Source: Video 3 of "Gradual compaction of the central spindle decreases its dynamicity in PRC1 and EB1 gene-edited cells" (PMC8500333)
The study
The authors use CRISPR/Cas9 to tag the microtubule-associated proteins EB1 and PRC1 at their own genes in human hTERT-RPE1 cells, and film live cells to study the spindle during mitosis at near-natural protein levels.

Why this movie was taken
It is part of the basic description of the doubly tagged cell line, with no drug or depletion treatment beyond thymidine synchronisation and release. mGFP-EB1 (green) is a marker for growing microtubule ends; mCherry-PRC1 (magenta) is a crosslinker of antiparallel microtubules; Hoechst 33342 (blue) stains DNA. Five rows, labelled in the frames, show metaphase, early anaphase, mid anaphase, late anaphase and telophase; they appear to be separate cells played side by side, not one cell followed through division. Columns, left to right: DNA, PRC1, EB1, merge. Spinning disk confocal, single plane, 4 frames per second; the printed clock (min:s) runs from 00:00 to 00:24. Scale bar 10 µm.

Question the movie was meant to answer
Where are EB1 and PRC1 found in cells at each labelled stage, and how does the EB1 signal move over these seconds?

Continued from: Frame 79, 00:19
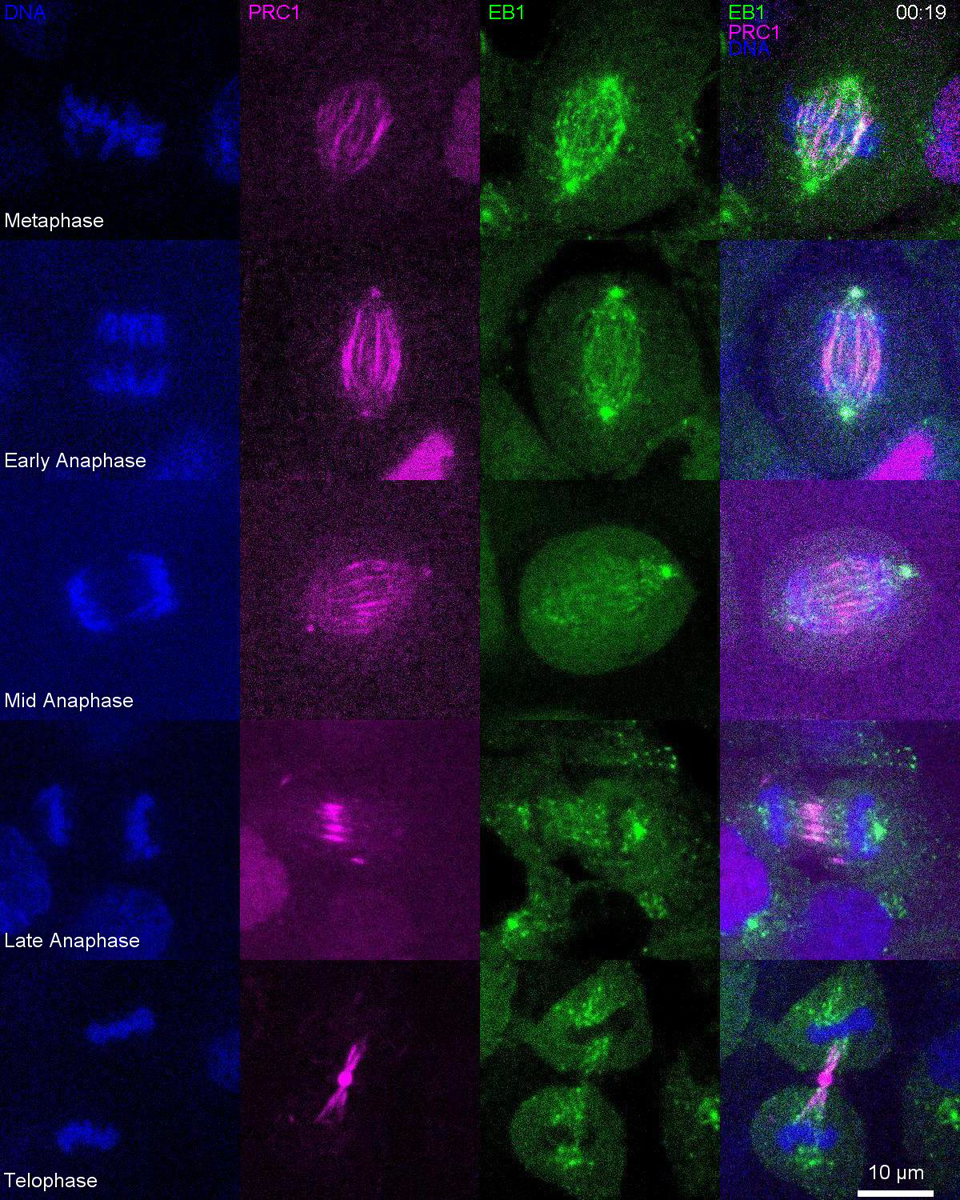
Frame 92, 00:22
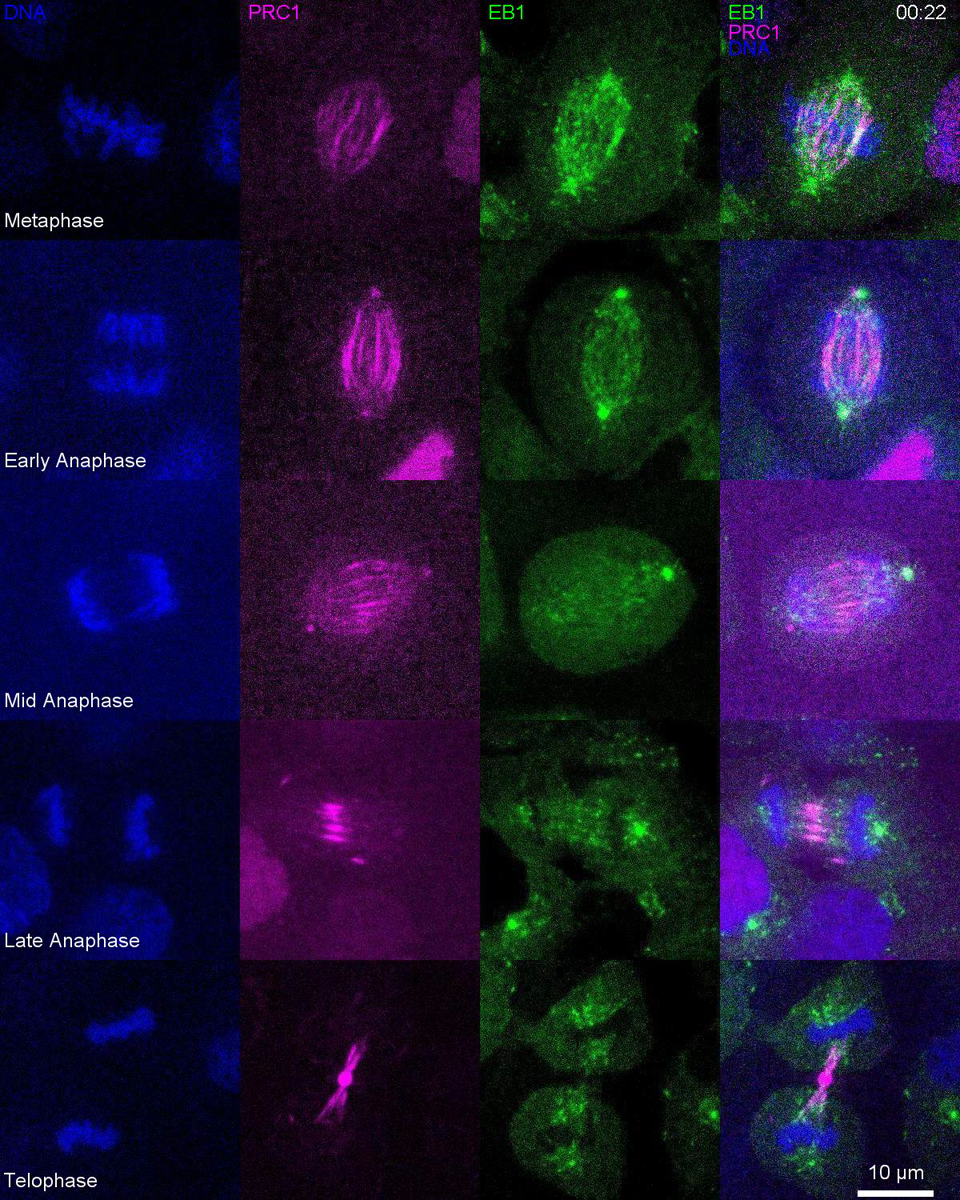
Microtubules keep growing around their organising centres, and the early-anaphase spindle continues its second swing as a unit. Its two EB1 pole foci shift sideways in opposite directions by roughly half a micrometre, with no clear change in the distance between them. The axis turns another four degrees, reaching the same tilt of about eight degrees that it held in the first seconds. The cell outline does not move, so this is rocking inside the cell, perhaps from uneven astral pulling at the cortex, which this movie does not report. EB1 at one pole now sits beside PRC1, but PRC1 still shows its snapshot from about 18-19 s, so the offset is probably a timing mismatch rather than separation of the proteins.

In late anaphase, the EB1 pole focus carries short projections, consistent with astral growth. In the two tracks across the cleft, the bright leading comets disappear as they reach the free edge, while those behind keep advancing, as expected if ends stop growing at the cell margin. Telophase EB1 remains clustered poleward of the chromatin and on the bundles beside the bridge. Both dim together with the cytoplasm, so bleaching explains the fall and growth need not have slowed.

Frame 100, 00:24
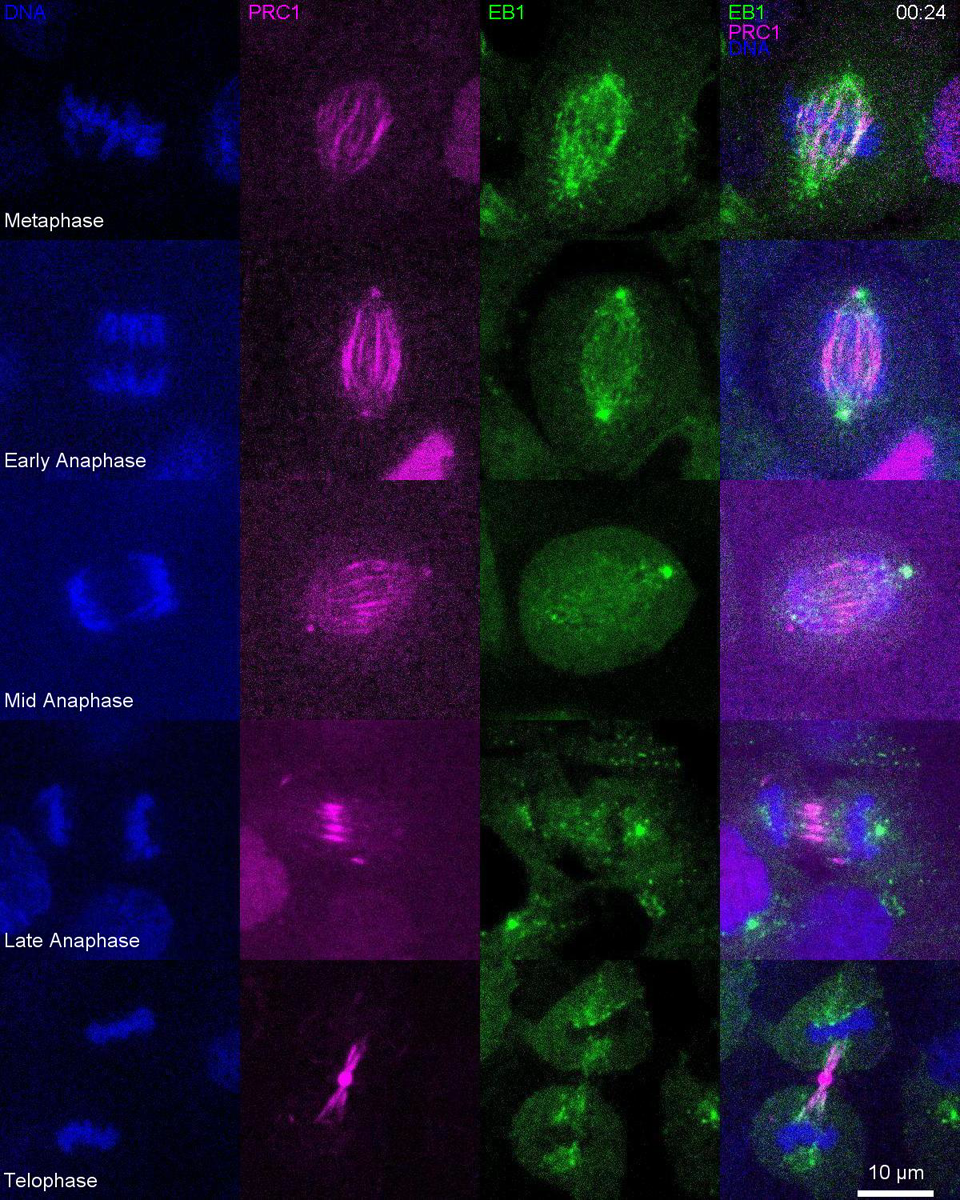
Microtubules keep polymerising to the end of the movie, with astral growth now clearest in metaphase. At one metaphase pole, the compact EB1 focus is surrounded by short streaks and puncta splayed away from the spindle. Individual comets can be followed outward from it at about 0.3 µm per second, so these are plus ends growing toward the cortex. In mid anaphase, EB1 puncta appear beside the bright pole focus, consistent with newly growing ends there.

The early-anaphase poles hold their new positions, at about the same tilt as in the first seconds. The spindle has thus rocked out, back and out again over the movie, which argues against a steady turn and would fit fluctuating forces on its two ends; the source of those forces is not visible. Across the cleft from the late-anaphase cell, evenly spaced EB1 puncta fill both tracks again, including the outer stretch that had dimmed, as following comets reach it. Telophase EB1 still flanks the EB1-poor midbody.

PRC1 and DNA show no new image. Over 24 seconds, then, EB1-marked ends grow outward from the poles and turn over repeatedly while PRC1's stage-specific pattern persists; its molecular exchange remains untested here.

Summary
EB1 follows growing microtubule plus ends, while PRC1 crosslinks antiparallel microtubules, so together they show where the spindle is growing and where it is bundled. At 00:00, across five separate cells, PRC1 lines long fibres in metaphase through mid anaphase, short midzone bars in late anaphase, and the midbody in telophase. This staged comparison fits the known anaphase focusing of PRC1, but no cell is seen making the transition.

EB1 comets stream away from the poles throughout, while spindle layout holds. The early-anaphase spindle rocks: its axis swings about 8 degrees by 00:06, returns by 00:16 and swings out again by 00:22. One pole fades by 00:06 and returns by 00:09 while the other stays bright, probably as the spindle tips in depth. Its chromatid masses part by roughly 0.8-1 µm between the two DNA images, 12.5 s apart. EB1 signal also bleaches: cytoplasmic EB1 falls by about 40-70% in the five cells, so dimming alone does not mean less growth. PRC1 was sampled every 6.25 seconds, and its exchange was not tested.

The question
The movie answers both parts. At 00:00, EB1 fills the spindle and poles in metaphase and early anaphase and lies among the bundles and at one prominent pole in mid anaphase. It marks the midzone and poles in late anaphase, and lies poleward of the chromatin and on the bundles beside the EB1-poor midbody in telophase. PRC1 follows the staged pattern above, with pole foci in early anaphase that weaken only at 00:06.

In the full four-per-second recording, 244 of 281 followed comets (87%) move away from the nearer pole, typically at 0.2-0.35 µm per second. Shuffling the frames leaves far fewer apparent tracks, with little directional bias. Late-anaphase midzone comets grow from both sides toward the PRC1 bars, metaphase astral comets grow outward, and telophase comets fan away from the poles. Comets deep in the crowded spindle are the least certain.

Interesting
PRC1 forms a small, persistent spot near one mid-anaphase pole in all four snapshots, about 1.2 µm from the nearest EB1 focus, and a weaker patch at the EB1-bright pole, most compact at 00:19. These could be PRC1 on pole material or minus-end bundles; the EB1 mismatch argues against simple bleed-through. I am sure of the spot, less sure that it is the pole. Co-staining a centrosome marker in z-stacks, with untagged controls, would test it.

In late anaphase, two short PRC1 streaks persist apart from the main bars from 00:00 to 00:24, one flanking the midzone and one by the edge of a chromatin mass. They may be antiparallel overlaps of peripheral or astral microtubules that help position the furrow. I am confident they exist, but only guessing at function. Imaging tubulin, KIF4A and RhoA activity there would help.

EB1 puncta beside the late-anaphase cell form two roughly parallel tracks, clearest at 00:06 and 00:24. All 27 followed comets there move toward the free edge, at about 0.15 µm per second. A cleft separates them from the dividing cell and an out-of-focus nucleus lies behind them, so they probably belong to an interphase neighbour and say little about mitosis. Bundled or repeatedly used microtubules could guide this growth. Membrane and tubulin markers would test ownership and bundling.

